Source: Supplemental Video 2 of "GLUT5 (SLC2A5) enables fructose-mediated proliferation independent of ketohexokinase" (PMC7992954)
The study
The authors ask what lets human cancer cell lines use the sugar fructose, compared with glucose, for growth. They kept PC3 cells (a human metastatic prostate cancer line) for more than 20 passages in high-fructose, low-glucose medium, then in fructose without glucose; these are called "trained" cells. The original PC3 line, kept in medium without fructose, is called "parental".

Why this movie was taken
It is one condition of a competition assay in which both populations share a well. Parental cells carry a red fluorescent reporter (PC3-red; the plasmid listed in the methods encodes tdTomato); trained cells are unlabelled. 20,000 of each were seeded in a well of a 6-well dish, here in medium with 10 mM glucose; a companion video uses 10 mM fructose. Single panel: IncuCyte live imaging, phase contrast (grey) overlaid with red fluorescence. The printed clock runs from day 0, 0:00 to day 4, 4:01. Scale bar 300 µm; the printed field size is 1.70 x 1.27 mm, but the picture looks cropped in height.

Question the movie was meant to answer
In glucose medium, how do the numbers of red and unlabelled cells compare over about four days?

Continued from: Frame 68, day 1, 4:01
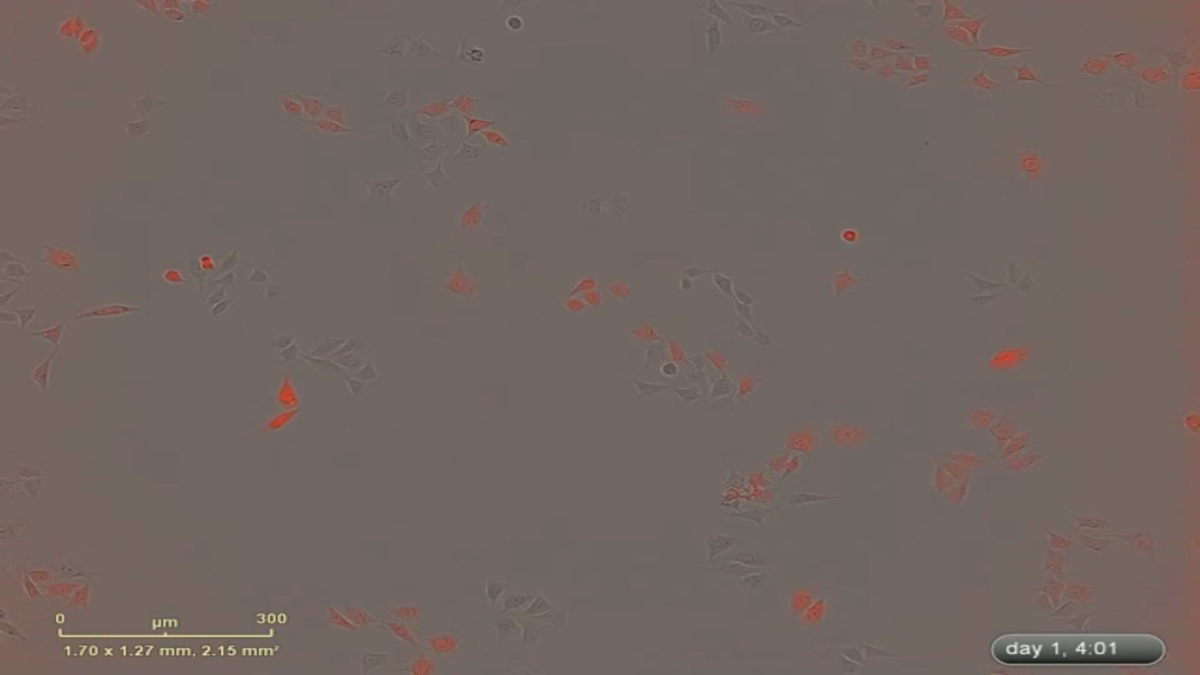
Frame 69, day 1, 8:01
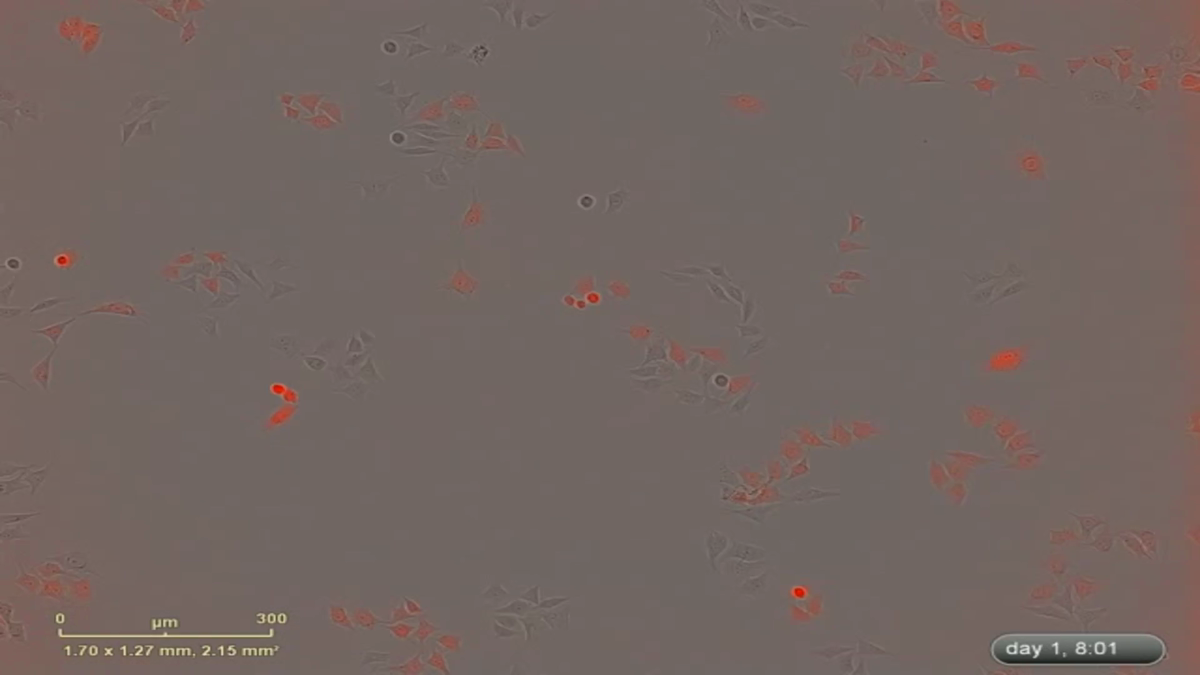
Both lineages keep cycling, and several parental sister pairs divide in near-synchrony. Two neighbouring parental cells right of centre become a row of four spread cells, completing mitosis and re-adhesion within four hours. The lone spherical parental cell and the flat cell below it each become pairs, which settles the sphere as a mitosis. In the bright lower-central pair, one cell has been replaced by two small daughters while the other is now round and intense. One member of the brightest left-hand pair is now a tight doublet, so strong tdTomato expression does not prevent division.

Trained cells match this activity. The rounded cell at the top gives way to several spread cells, probably including its daughters, and about five others are now phase-dark spheres, probably in mitosis. The irregular upper-central trained cell is more speckled and still unspread, favouring death over delayed division. A few large, isolated parental cells have not divided, perhaps cycling slowly. Neither lineage has a clear lead.

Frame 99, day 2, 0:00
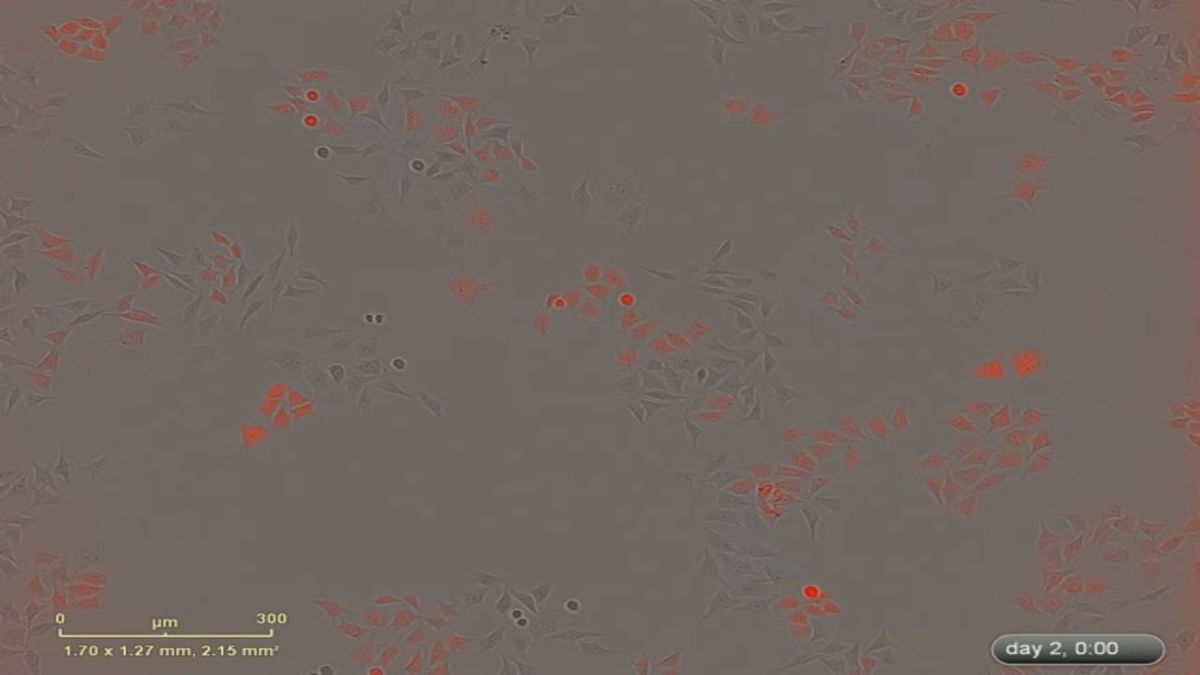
Both lineages go through about another round of division in 16 hours, and family clusters are becoming dense colonies. Most of the large, isolated parental cells I called possibly slow were indeed cycling: the bright one at the right stays flat and single through 16:00, then is two cells by 20:00, and those above it and at the upper centre also become pairs. The two beside the central cluster, sisters born in the first hour of the movie, both remain single two days later, so they may be slower or arrested.

Sister synchrony also appears among trained cells. Their right-hand group has several small, dark mitotic bodies at 16:00, all spread by 20:00, and fresh doublets and spheres now mark other trained clusters.

In the lower mixed cluster, a wrinkled, ridged labelled body has kept its texture since the first frame and only looks more intense as labelled cells gather around it. That is far too long for mitosis; debris or the remains of a dead cell, with live neighbours piled against it, is likelier. The irregular upper-central trained cell leaves only specks, supporting death.

Open substrate remains, and neither lineage clearly leads.

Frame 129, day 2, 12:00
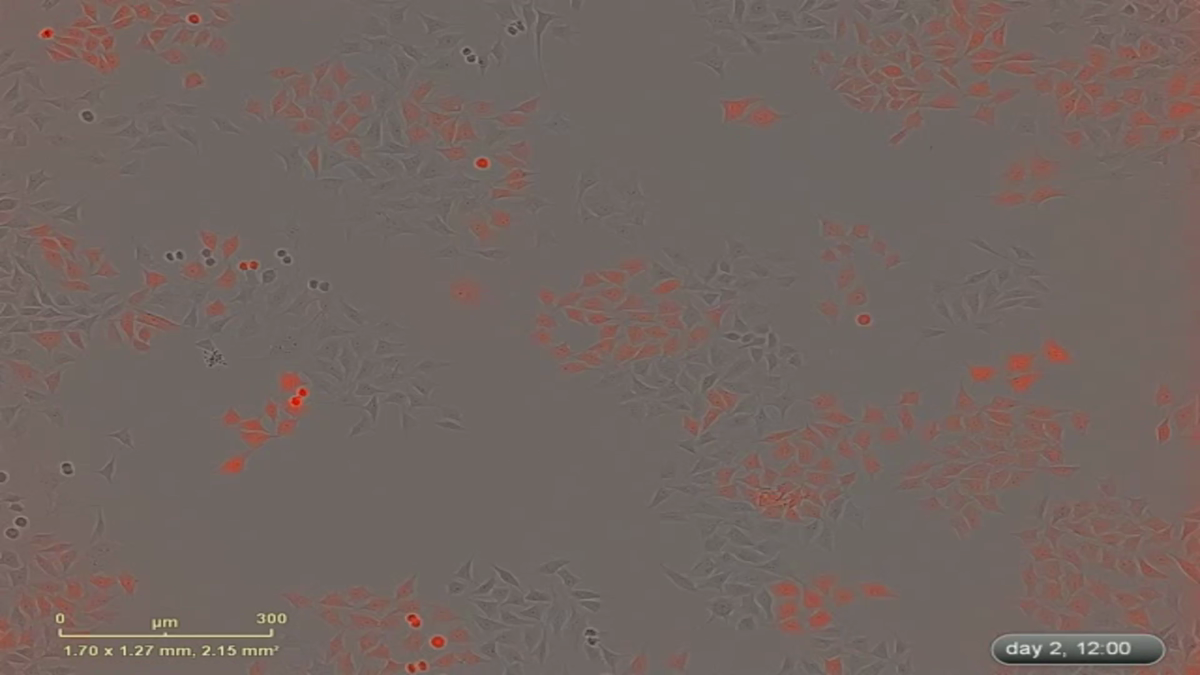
Both lineages go through another wave of division, and related cells still divide nearly together. In the central parental group several members round up by 1:11, and by 12:00 it is a dense island; the large right-hand colony fills in similarly. On the trained side, about four tight doublets sit together in the left mixed cluster at 12:00, probably fresh sisters.

The bright right-hand parental pair, only 8 to 16 hours old, becomes four cells between 4:01 and 8:01. Its mother had lingered undivided, so she may have grown unusually large; in other animal cells, larger cells spend less time in G1 (PMC5876018).

Of the two sisters beside the central cluster, the upper is replaced by a pair by 8:01, more than two days after her own birth, which leaves the lower one as the candidate for arrest. The ridged labelled body in the lower mixed cluster keeps its dark texture while neighbours pack around it, consistent with persistent debris. A dark, speckled cluster of debris below the left mixed cluster is probably a dying trained cell. Neither lineage clearly leads.

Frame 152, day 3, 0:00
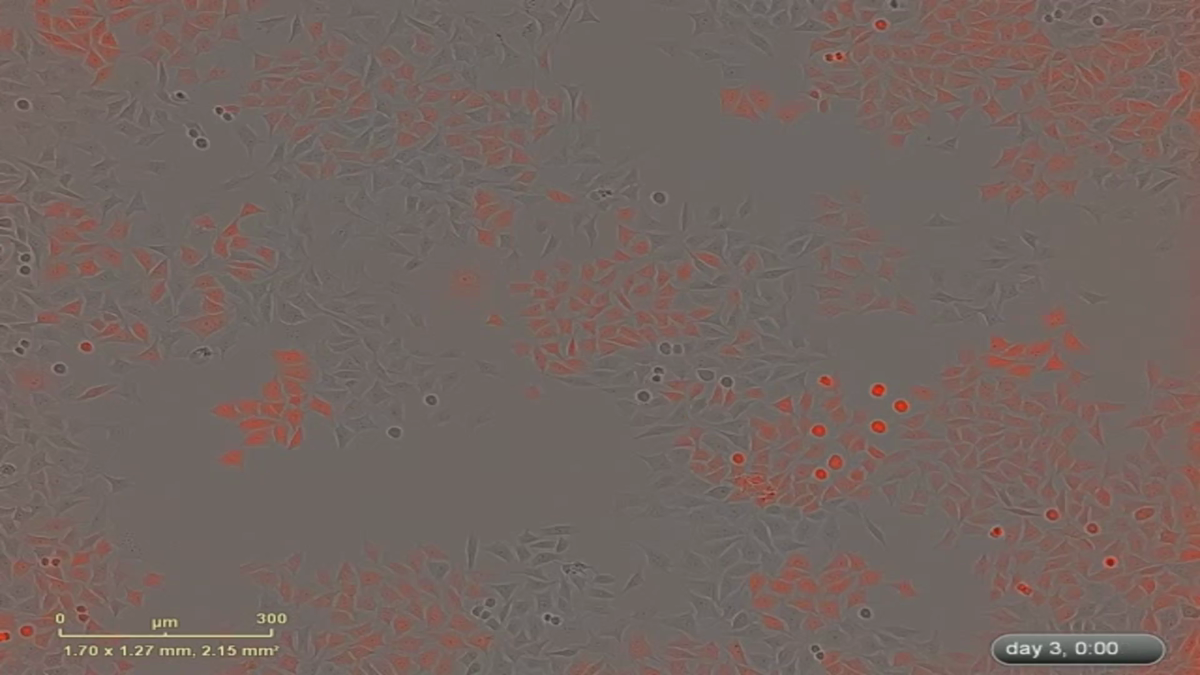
Both lineages keep dividing as their colonies merge, and mitosis sweeps through one family after another. About ten parental cells are rounded in the upper-right colony at 16:00. By 0:00 most there have spread again, while roughly eight spheres appear together in the right-central colony, which had only one or two at 20:00. Clonal descent probably keeps these relatives in similar cycle phase. Trained cells do the same: the doublets in the left cluster have flattened by 16:00, when another group rounds up beside the upper-left parental cells.

One of the four bright right-hand parental cells has been replaced by two by 20:00, when another member is a sphere. By 0:00 that family is about seven or eight spread cells, so most members divided roughly 12 to 20 hours after their own birth.

The large parental cell left of the central colony remains single after three days, while her sister's two daughters have become about four cells by 0:00; this contrast strengthens the case for arrest. Speckled trained debris appears in two more places, probably scattered deaths. Dense colonies still contain mitoses, so crowding has not stopped growth, and neither lineage clearly leads.

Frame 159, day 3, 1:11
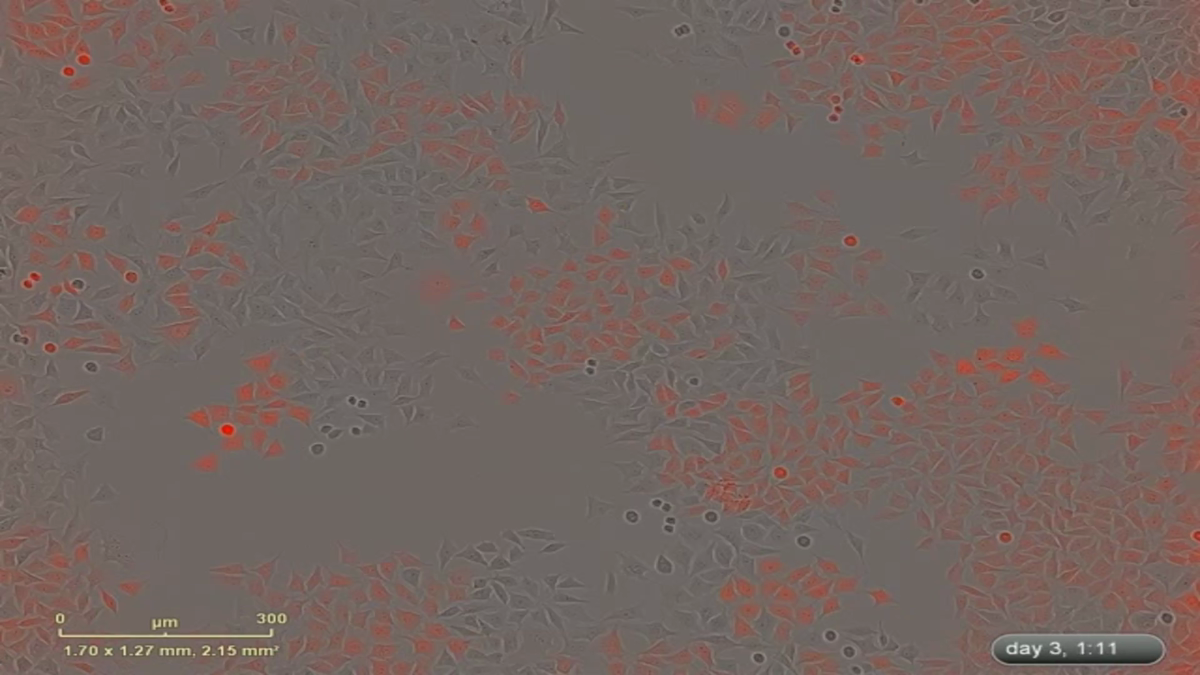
Mitosis passes quickly from one family to the next in both lineages. In the right-central parental colony, seven of the eight or so spheres are gone and spread cells fill the area, leaving one round cell. They were probably already late in mitosis at 0:00, since division and re-adhesion finished within 71 minutes by the printed clock. The trained spheres just above that colony have mostly flattened too, while a separate trained group below it now holds several spheres and fresh doublets. More trained doublets appear beside the bright left-hand parental family, where one tdTomato-rich cell has itself rounded up.

The speckled trained bodies I called debris at 0:00 are no longer evident. They may have detached, but some could have been daughters blebbing as they respread after cytokinesis, so those deaths are less certain.

The large parental cell left of the central colony remains single. Division stays active in both lineages, with no clear lead.

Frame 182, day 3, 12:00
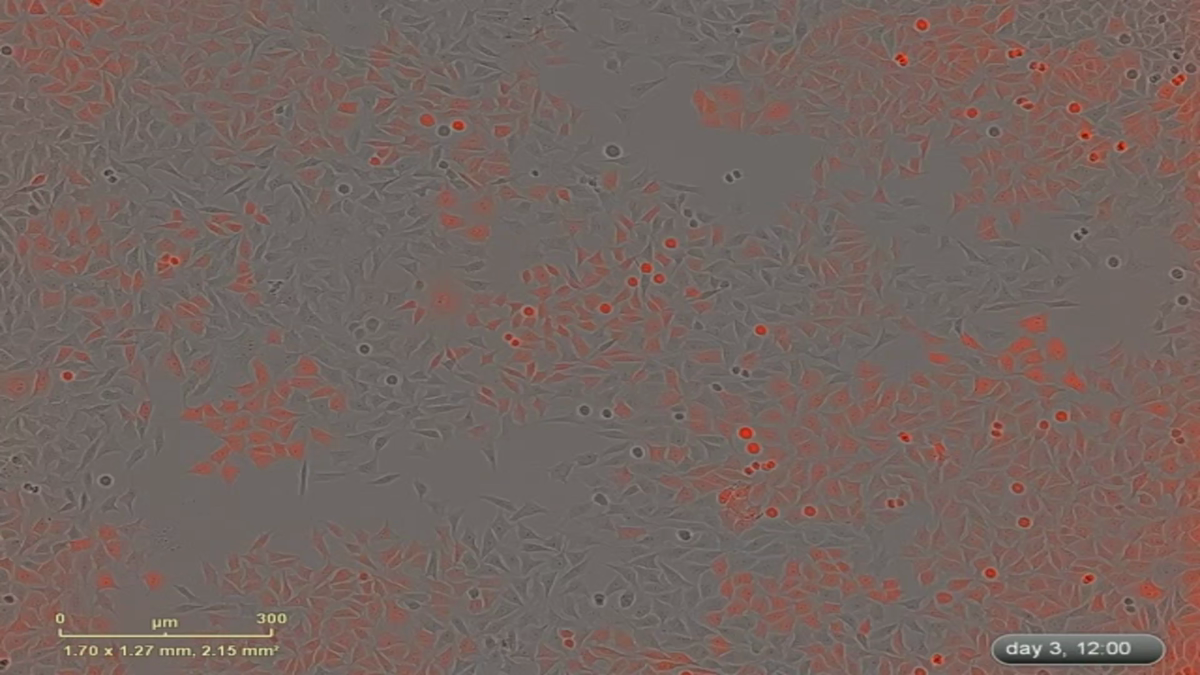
Both lineages turn over most of another round of division, each family on its own schedule. In the bright left-hand parental family, the sphere at 1:11 is followed by several round or paired cells at 4:01, and all have spread by 8:01. The lower-central parental colony rounds up at about the same time, but its last doublets re-spread only after 8:01. At 8:01 a row of small, intense parental bodies in the upper-right colony, probably several daughter pairs, marks another family dividing together, and it has flattened by 12:00. By then, spheres and doublets dot the central island and the right-central colony, probably because cells born close together re-enter mitosis together. The bright right-hand family stays flat throughout, as expected if its members are only 12 to 16 hours old and still in interphase.

Trained cells keep pace: four or five spheres above that family at 4:01 are replaced by spread spindles by 8:01. Trained spindles also extend into the shrinking bare substrate, through migration as well as division. A dark, speckled trained body among the left clusters is probably a dying cell.

The large parental cell left of the central island still has not divided. Mitoses persist inside dense colonies, so neither glucose nor crowding is clearly limiting, and no lead is evident.

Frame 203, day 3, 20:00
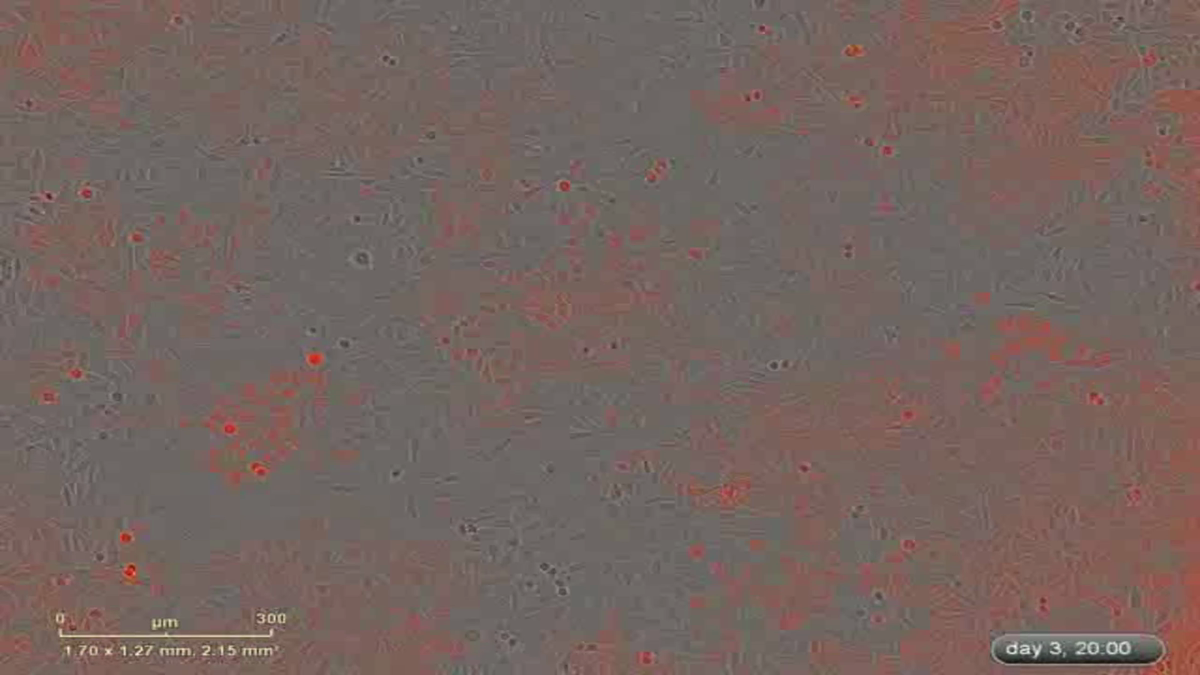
Both lineages are still dividing nearly four days in, with rounded, compact cells and close doublets of each type scattered through the colonies. In the bright left-hand parental family, which had just spread by 8:01, at least three members are intense and round again at 20:00. They are probably entering or finishing the next mitosis, which would fit a cycle of well under a day. Two more intense bodies lie just below that family.

The spheres seen at 12:00 in the central island and right-central colony are mostly gone, as expected if those cells divided and re-spread. Trained cells contribute their own dark doublets, including a cluster of small round bodies near the lower centre, probably fresh sisters.

Compression has erased most flat-cell outlines, so the apparent smoothness is not cell loss, and gap closure, the undivided parental cell and relative numbers cannot be judged here. Continued mitosis argues against glucose exhaustion or complete contact arrest, though a modest slowing could be missed.

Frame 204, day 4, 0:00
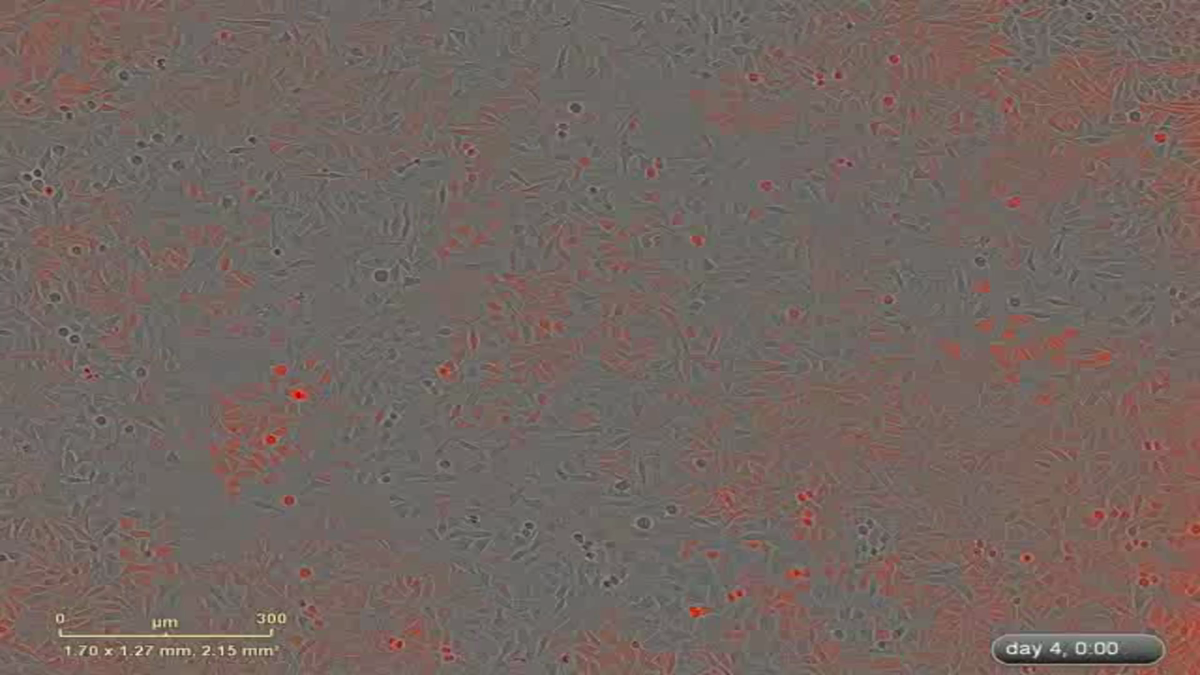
Both lineages are still dividing as the dish nears confluence, with mitosis again moving between neighbouring relatives. In the bright left-hand parental family, the round cell on its left side and the doublet at its lower edge are gone, probably divided and re-spread, while other members are now round and intense. The two intense bodies below that family have also given way to flatter labelled cells.

In the lower right, two close parental doublets lie side by side, probably four daughters of related cells. Just beyond them, about five small, round trained cells form a tight group where only one or two stood out before. Scattered trained spheres on the left add to the activity.

One unusually large, round trained cell above the central-left area seems to persist, perhaps delayed in mitosis or loosely attached.

Clearer outlines show closely packed spindles of both types, confirming that the earlier smoothness was not cell loss. The lineages remain patchy and intermingled, with no clear lead by eye.

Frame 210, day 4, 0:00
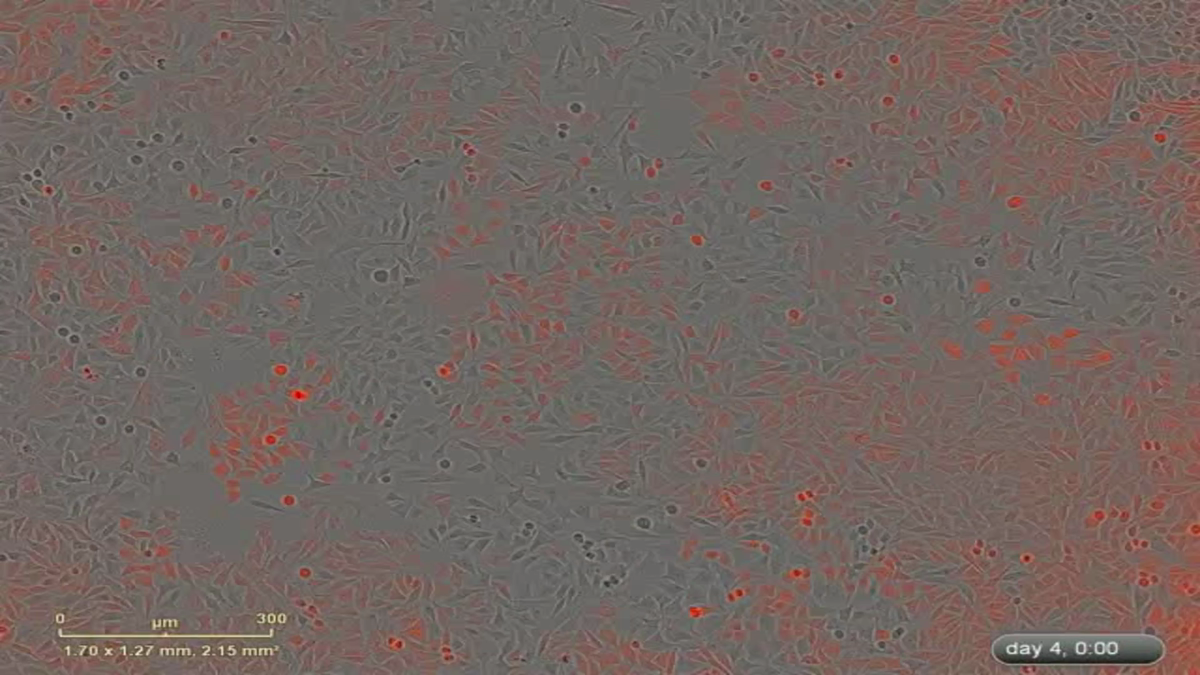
Neither lineage visibly changes, because the clock stays at day 4, 0:00 and every cell holds its place. The rounded members of the bright left-hand parental family, the tight trained group at the lower right and the unusually large round trained cell therefore remain unresolved; the large cell's persistence here is no further evidence of mitotic delay.

As the compressed picture sharpens, more flat tdTomato-bearing spindles become distinguishable in the central and left-hand parental colonies. Dim parental cells could thus have been mistaken for trained ones, so any count by eye should be treated cautiously.

Parental cells dominate much of the right side, while trained cells fill much of the centre and left. Such patches probably reflect local clonal expansion from scattered founders, since daughters mostly stayed nearby, rather than one lineage displacing the other. Rounded cells of both types suggest continued division in the crowded layer, but overall numbers still show no clear winner.

